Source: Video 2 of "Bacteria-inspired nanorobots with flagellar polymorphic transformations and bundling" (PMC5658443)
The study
The authors build cell-free swimmers by attaching flagella, repolymerized from Salmonella typhimurium (SJW1103) flagellin, to superparamagnetic nanoparticles (about 40-400 nm) through biotin-streptavidin. They drive them with rotating magnetic fields and test how they swim and steer. There are no living cells.

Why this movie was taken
It follows a swimmer with several flagella on one nanoparticle (the paper counts four) in a field rotating at 8 Hz. The operator changes the field's rotation direction during the recording, with a 180° reversal and a 90° turn; the times are not printed. Flagella are labelled with Cy3 and appear bright in greyscale epifluorescence (100x oil objective); the nanoparticle is not visible. Images were acquired at 24 Hz; playback speed is not stated. Other fluorescent objects may be in view. Single panel after a title card. Scale bar 5 µm.

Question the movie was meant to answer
How do the swimmer's movement and the arrangement of its flagella respond, if at all, when the direction of field rotation is changed?

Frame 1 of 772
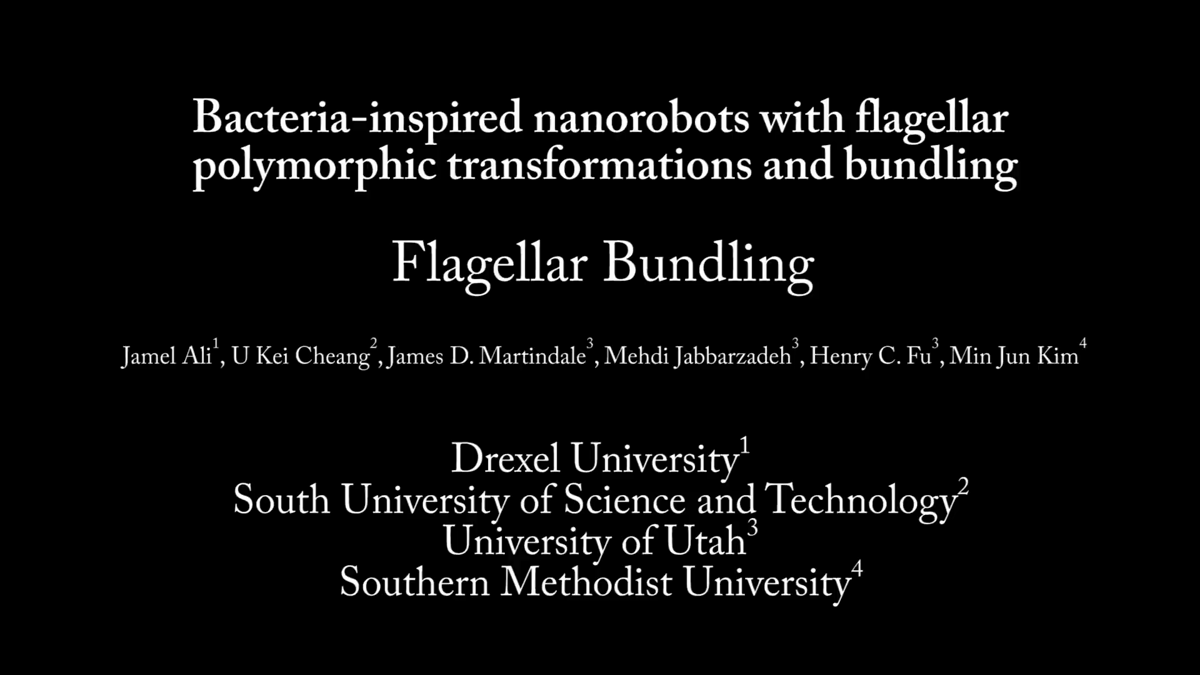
The swimmer is a cell-free construct: several Salmonella flagellar filaments, helical polymers of flagellin, are tied by biotin-streptavidin to one superparamagnetic nanoparticle. In a living Salmonella, each filament is turned by its own membrane motor through a flexible hook. Counterclockwise rotation gathers the left-handed filaments into a propelling bundle, and when motors switch to clockwise, filaments can leave the bundle and change helical form. Here there are no motors, hooks or chemotaxis signals. The rotating field twists the particle, which should carry all its filaments round together, and viscous drag on the turning helices should convert that rotation into thrust. Any bundling would therefore have to come from filament elasticity, attachment geometry and fluid forces.

The experiment asks whether reversing the 8 Hz rotation, or turning its axis by 90°, redirects the swimmer, and whether its filaments gather, spread or swap sides. A rigid chiral swimmer should simply back up along its path when rotation reverses; a flexible, multi-flagellated one could rearrange instead.

The swimmer's state cannot yet be judged, because this frame is only a title card. Its heading, "Flagellar Bundling", gives the authors' interpretation, and no Cy3-labelled filament is visible to support or test it.

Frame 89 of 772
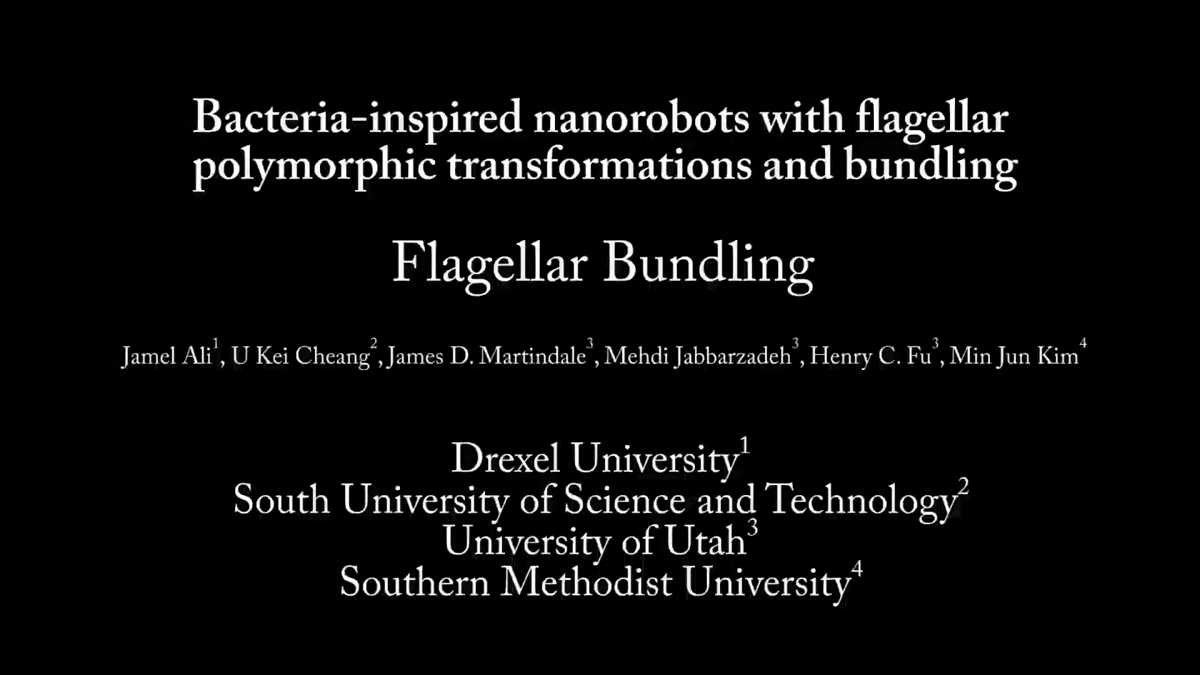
The swimmer has not yet come into view: the title card still fills the frame, so no Cy3-labelled filament can be followed and this interval says nothing about rotation, bundling or steering. None of these 89 frames counts as swimming time, and neither the reversal nor the 90° turn can have been seen yet.

When the recording starts, the first thing to establish is the swimmer's baseline before any field change: whether its filaments already lie together on one side of the unseen nanoparticle or splay from it, and which way it travels relative to them. Without that starting arrangement, a later gathering of filaments could not be told apart from a bundle that was simply built in when the flagella attached.

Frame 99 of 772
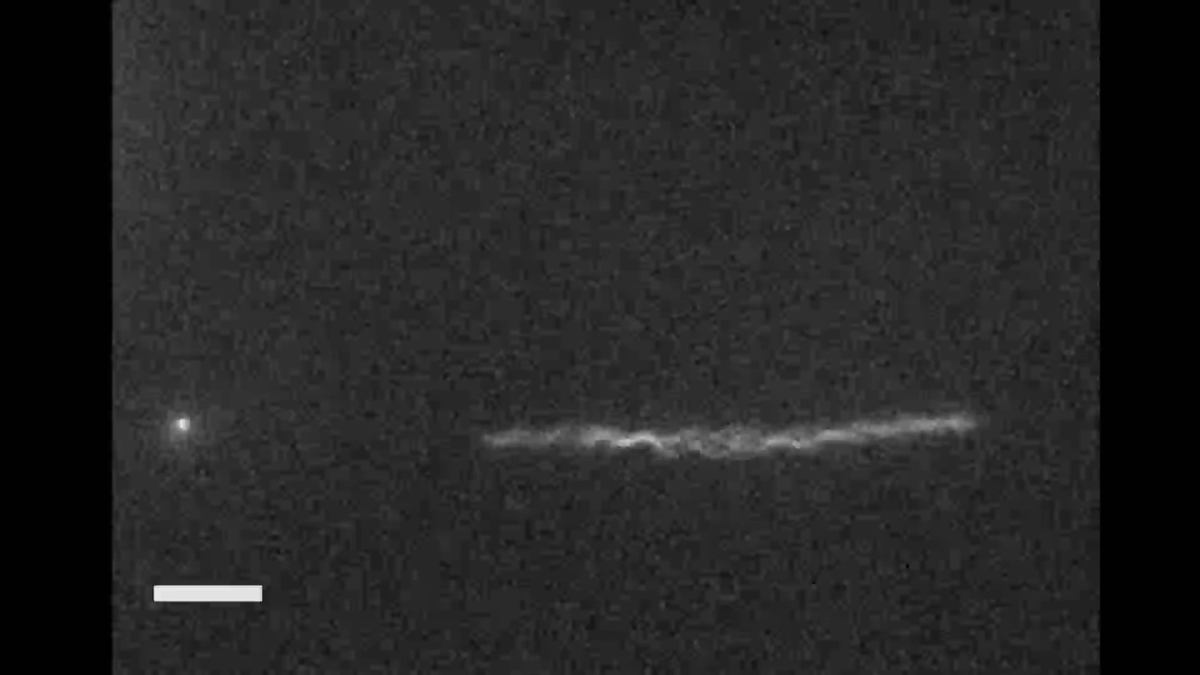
The swimmer is now visible, and its flagella already lie along a common axis. The Cy3-labelled filaments form one slender, slightly bent, wavy structure about 23 µm long, with none splayed widely to the side. That is long for one bundle rooted at one end, so filaments probably extend from the nanoparticle in two opposite directions. The middle looks thicker and more tangled, as if strands overlap there, while both ends taper to thinner, smoother stretches. The particle may sit near this middle, but it is unseen, and the four filaments cannot be counted.

The ripples fit helical filaments, probably near the normal form, though overlap and rotation during the exposure (up to a third of a turn at 8 Hz) could blur the pitch. One image shows neither rotation nor travel, so the alignment could be flow-driven or built in at attachment. The separate spot, about 14 µm from the nearest end, is probably unattached fluorescent material and may serve as a reference for drift.

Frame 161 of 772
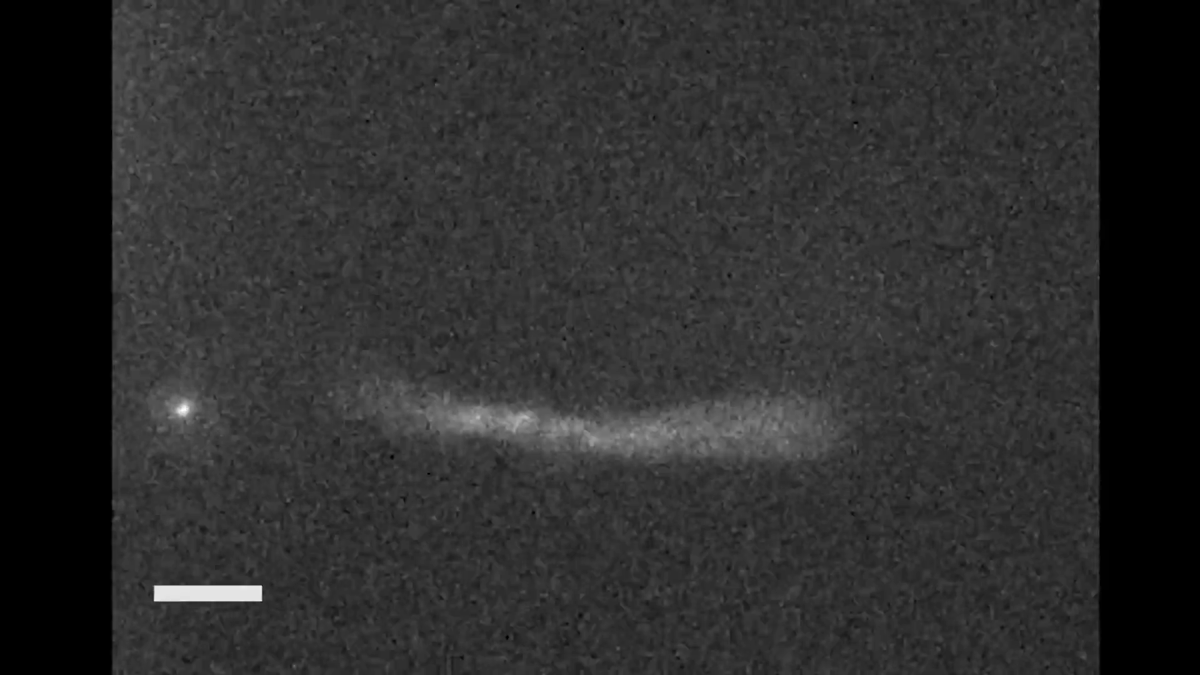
The swimmer is moving lengthwise, toward the separate spot: both ends advance together by about 6 to 7 µm while the spot stays nearly fixed, so general drift is unlikely unless that spot is stuck to the glass. Magnetic torque turning the flagellar helices would produce such axial thrust, although the rotation itself cannot be resolved.

Partway through, the filaments change from a tight, wavy strand to a broader, blurred envelope, in only about ten frames. The trailing end flares most, from roughly 1 to 3 µm wide, while overall length stays near 23 to 24 µm. That is wider than one normal flagellar helix, so the rear filaments are probably loosening or sweeping a cone around a bent particle junction. The swimmer may also have tilted or left the focal plane; the spot remains sharp, so a simple refocus is less likely.

Travel continues the same way at about 0.1 µm per frame before and after the flare, so the change in filament arrangement neither slows the swimmer nor comes with any sign of a field change.

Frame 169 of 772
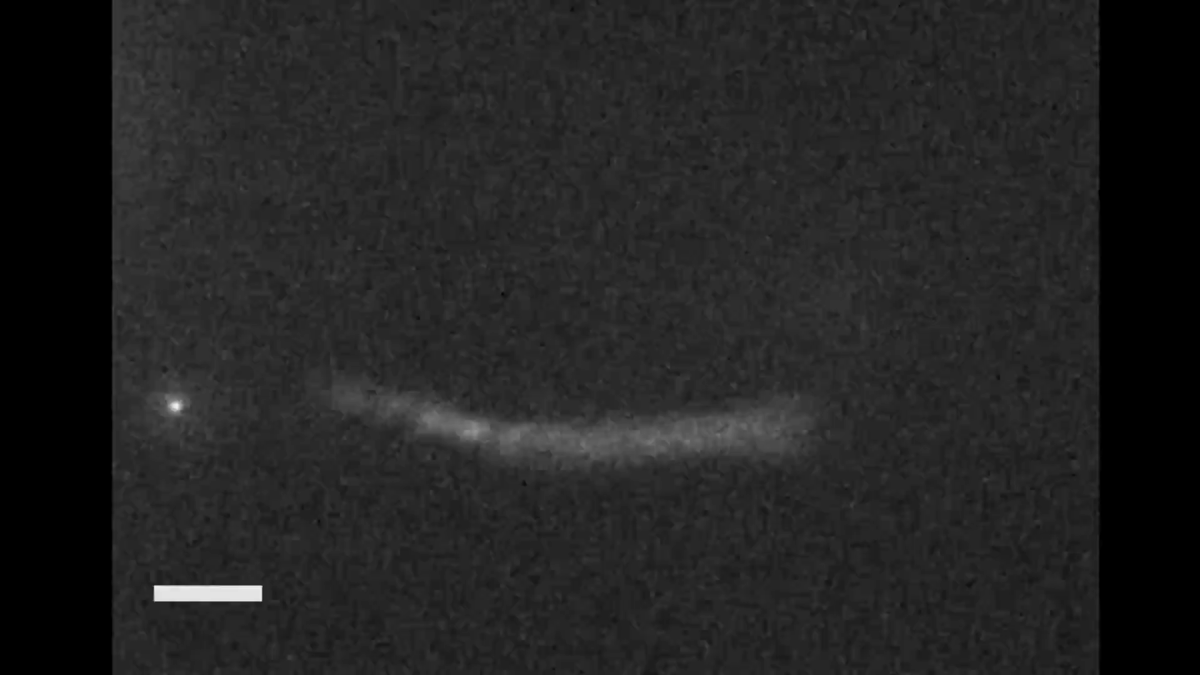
The swimmer keeps advancing the same way with its filaments still loosened, so neither the reversal nor the 90° turn shows up as a change of path here. Its leading and trailing ends move forward by about 1.2 to 1.3 µm. The separate spot shifts the same way by about 0.4 µm, so it is probably not stuck to the glass, and about two-thirds of the swimmer's advance exceeds the spot's drift. That remainder matches the earlier pace of about 0.1 µm per frame.

The filaments bend into a smoother arc, while the bright, narrow waist now lies nearer the leading end and the middle has broadened. If the waist marks the particle junction, it should hold its place along the swimmer; its apparent shift suggests instead a node in the sweep of flexible, rotating filaments. The rear envelope remains about 2.5 to 3 µm wide, so rebundling is not evident.

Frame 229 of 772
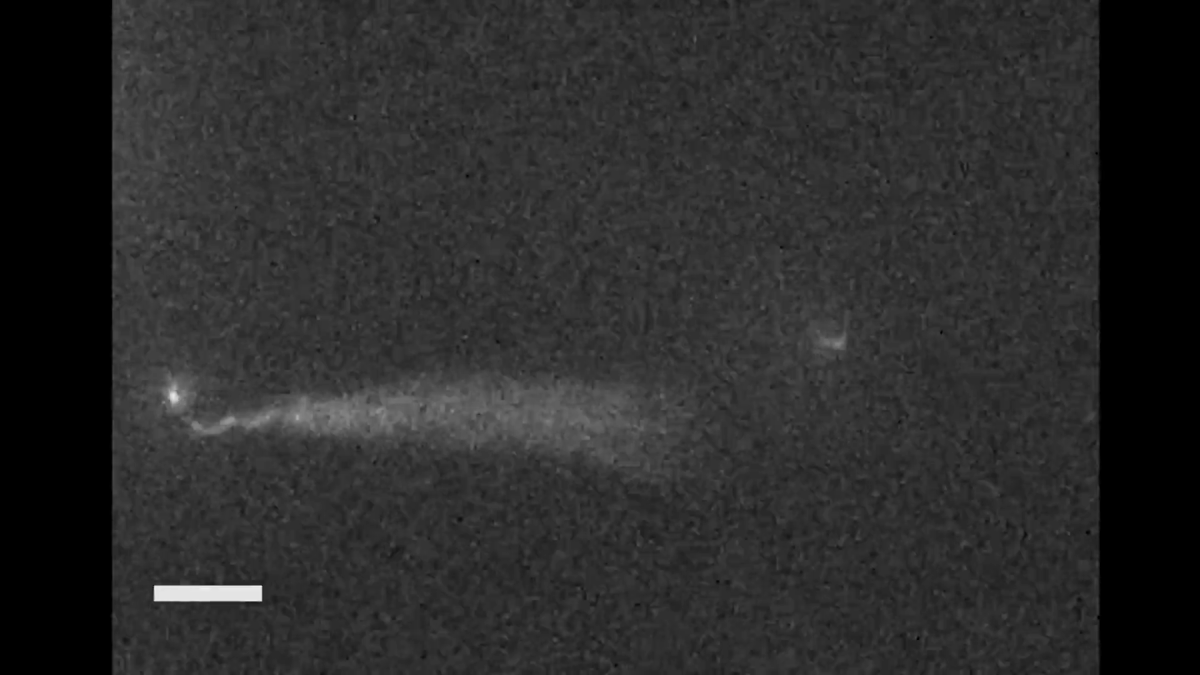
The swimmer keeps driving itself forward lengthwise, with no reversal or 90° turn. Its leading end advances about 6 µm at a nearly even pace, and its length stays near 23 µm. The separate spot only wanders and returns close to its starting place, so my earlier subtraction of drift was unwarranted: nearly all of this advance is the swimmer's own, probably thrust from turning helices.

The two ends now behave differently. The leading filament sharpens from a blurred arc into a thin, wavy strand with ripples roughly 2 µm apart, compatible with a normal-form flagellar helix running close to its own axis. Behind it, the envelope fans out to nearly 5 µm and dims. Rear filaments may be splaying, or sweeping a wider cone because they join the particle at an angle. The spot stays equally sharp throughout, so a refocus of the whole field is unlikely; another object that sharpens behind the swimmer has probably drifted into focus by itself. The swimmer may still be tilting its tail out of focus, so this is not firm evidence of unbundling.

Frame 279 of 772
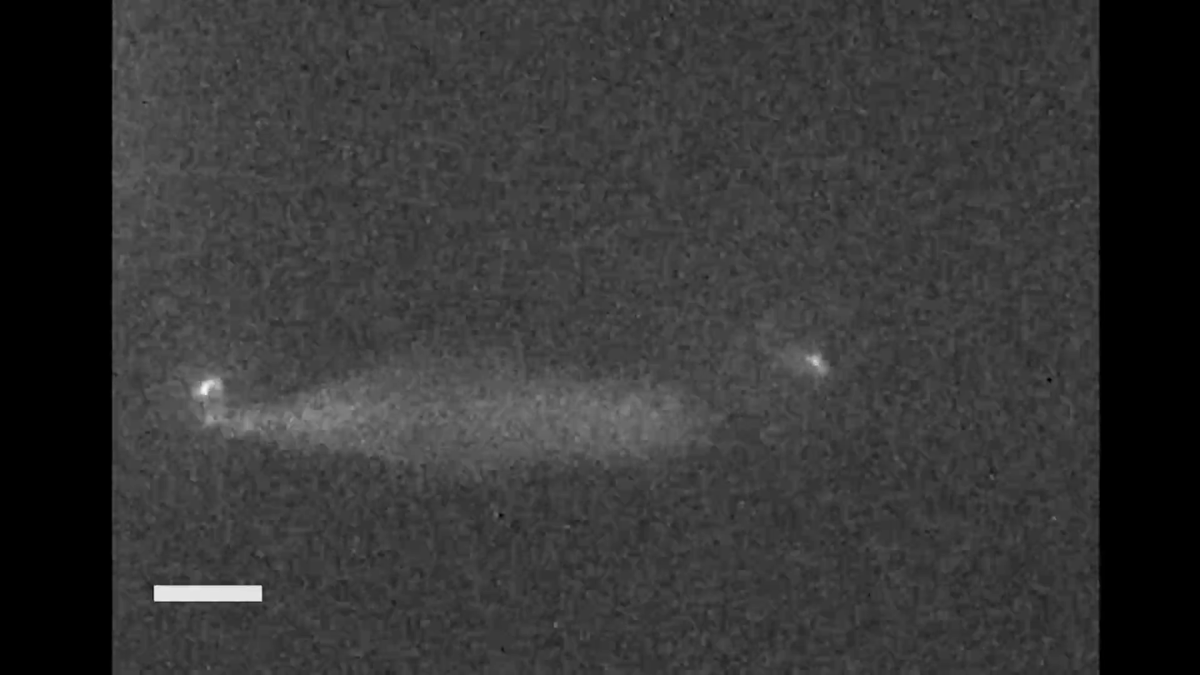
The swimmer stops advancing and begins to slip backward, the first candidate for a response to field reversal. Its leading tip gains about 1.5 µm at roughly the earlier pace, then retreats about as far, while the trailing end stays almost in place until it too shifts backward near the end. Reversed helical rotation would turn thrust around this way, but the retreat is short and slow, so this is not yet proof. The separate spot, now beside the tip, moves backward by a similar amount, whereas the object behind the swimmer does not. That argues against uniform drift but allows local flow or physical contact; by the end the spot nearly joins the tip.

The filaments do not regather. The thin, wavy leading strand persists through most of the interval and then blurs, while the rear envelope stays about 4 to 5 µm wide, arcing and then straightening into a spindle. Flexible filaments are probably still sweeping widely, though defocus could add to this, and none visibly swaps ends.

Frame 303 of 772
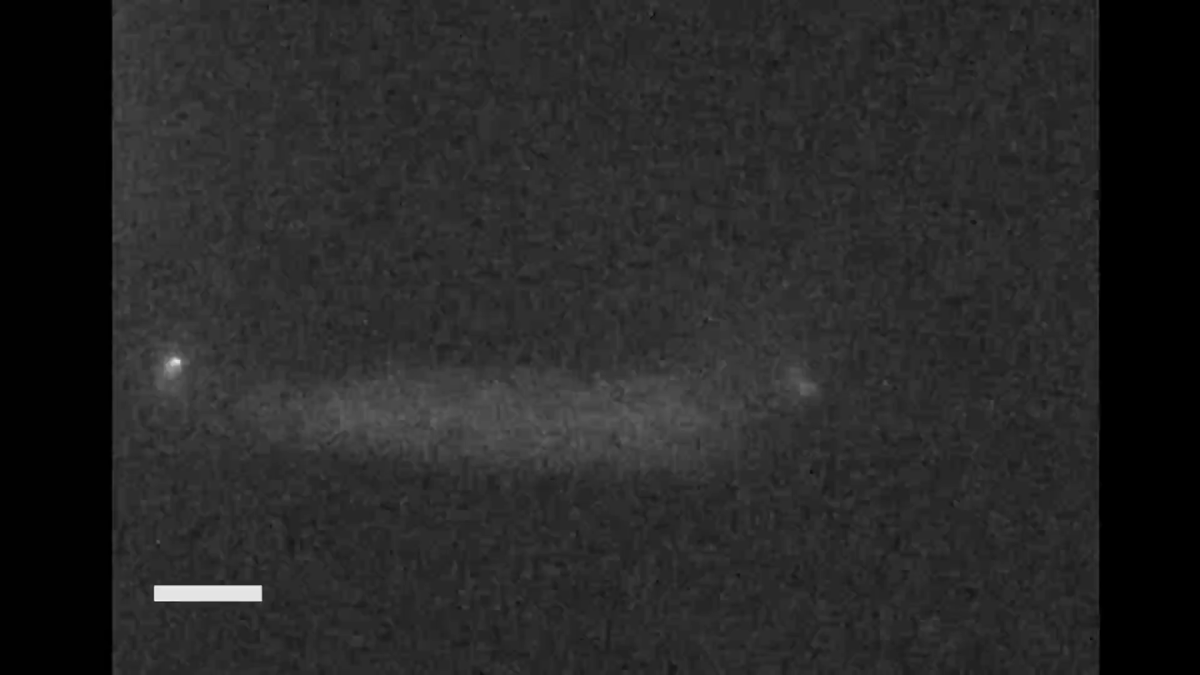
The swimmer now appears to back up as a whole, which strengthens the case for a reversal without settling it. For the first few frames it stays roughly in place; then both blurred ends shift backward by about 1.5 to 2 µm, at a pace close to the earlier advance. The neighbouring spot moves the opposite way by about 2 µm and separates from the tip, so the shared flow or contact I considered earlier is now less likely. Helices turning the opposite way would give this reversed thrust without the swimmer turning around, though no printed cue marks the field change.

The filaments still do not rebundle. The thin leading strand persists briefly, then fades into a broad, dim envelope about 4.5 µm wide along most of the body. Reversed drag may be making the leading filaments sweep wider, but the object behind also blurs, so part of this is probably lost focus, which also makes the tip's position uncertain.

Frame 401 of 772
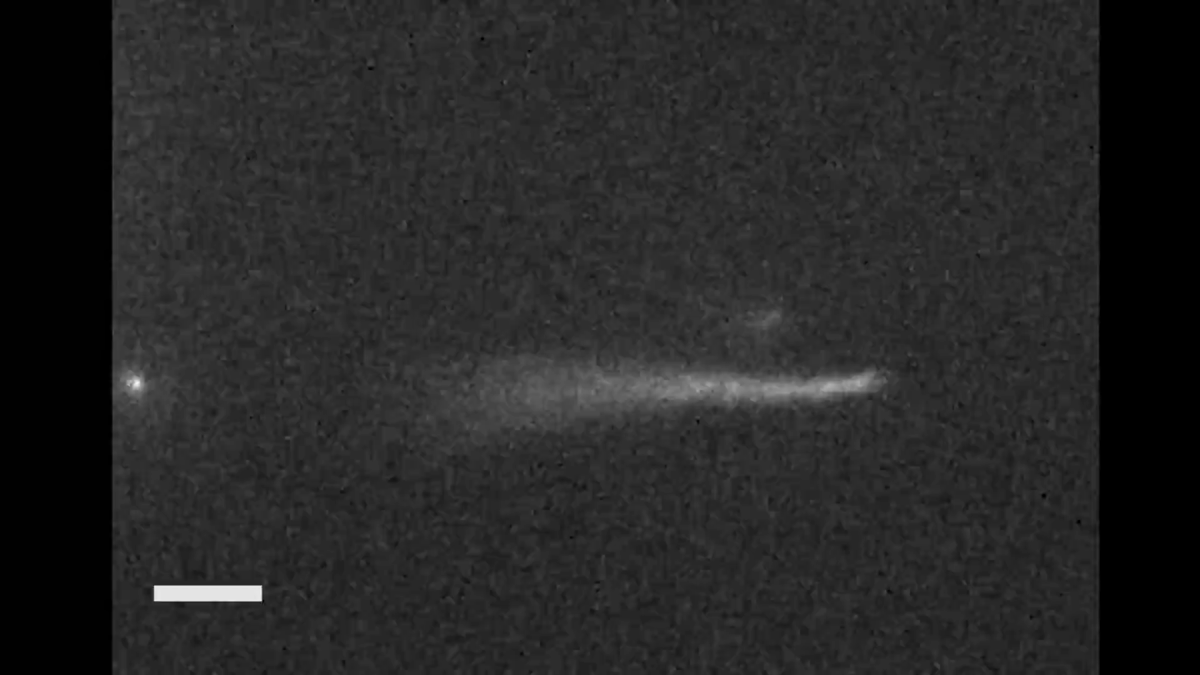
The swimmer now makes a sustained run backward, then turns forward again. Both ends shift about 8 to 9 µm before the run ends near frame 380, slightly faster than the forward swim, with no U-turn. Neither neighbouring object is carried along, and the swimmer passes the one formerly behind it, which weighs against bulk flow. A field reversal is the best explanation: turned the other way, the helices would reverse their thrust.

The filaments stay in a broad envelope, about 4 to 5 µm wide, through most of this run. The original rear begins to narrow just as the run ends, and it sharpens into a strand about 1 µm wide only after forward travel resumes, when it is the trailing end again. The original front remains fanned out, which inverts the earlier thin-front, wide-rear arrangement. Filaments may have regathered behind the particle under drag, or each end's sweep may simply have changed; tilt into focus could contribute, and no individual filament can be followed crossing the particle.

Over the last 20 frames or so the rear advances about 2 µm, at roughly the full earlier pace, so a second reversal of thrust has probably begun.

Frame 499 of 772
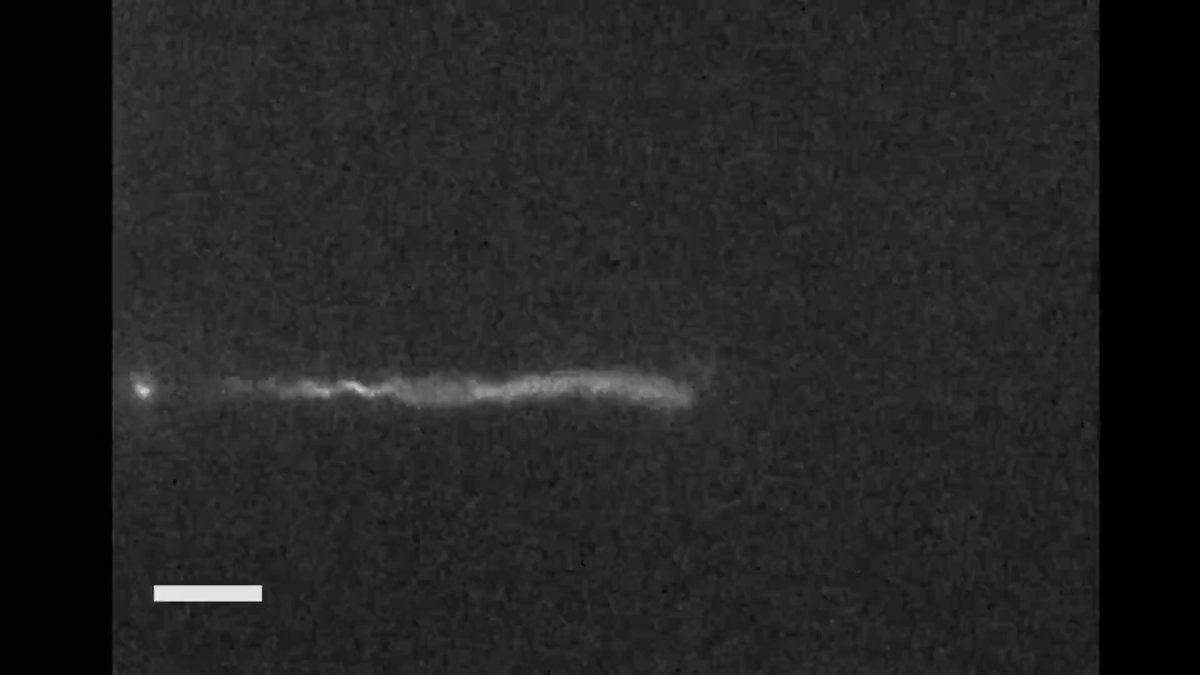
The swimmer is travelling forward again, continuing the turnaround that began near frame 380. Its rear tip advances about 9 µm at close to the original forward pace, without a U-turn, while the separate spot only wanders. A second field reversal is the simplest explanation, since helices turning the original way would restore the original thrust; no 90° turn appears.

The front fan, about 3 to 4 µm wide, narrows progressively from rear to front until a compact, rippled strand about 23 to 24 µm long spans the swimmer. A shallow mid-body bend travels with it before straightening, possibly marking the particle junction. The filaments may be gathering under restored rotation and drag, but a tilted swimmer levelling into focus would also sharpen progressively. By the end the rear blurs and thickens again and the front dims. Forward swimming has now accompanied both compact and loose arrangements, so direction alone does not set filament order.

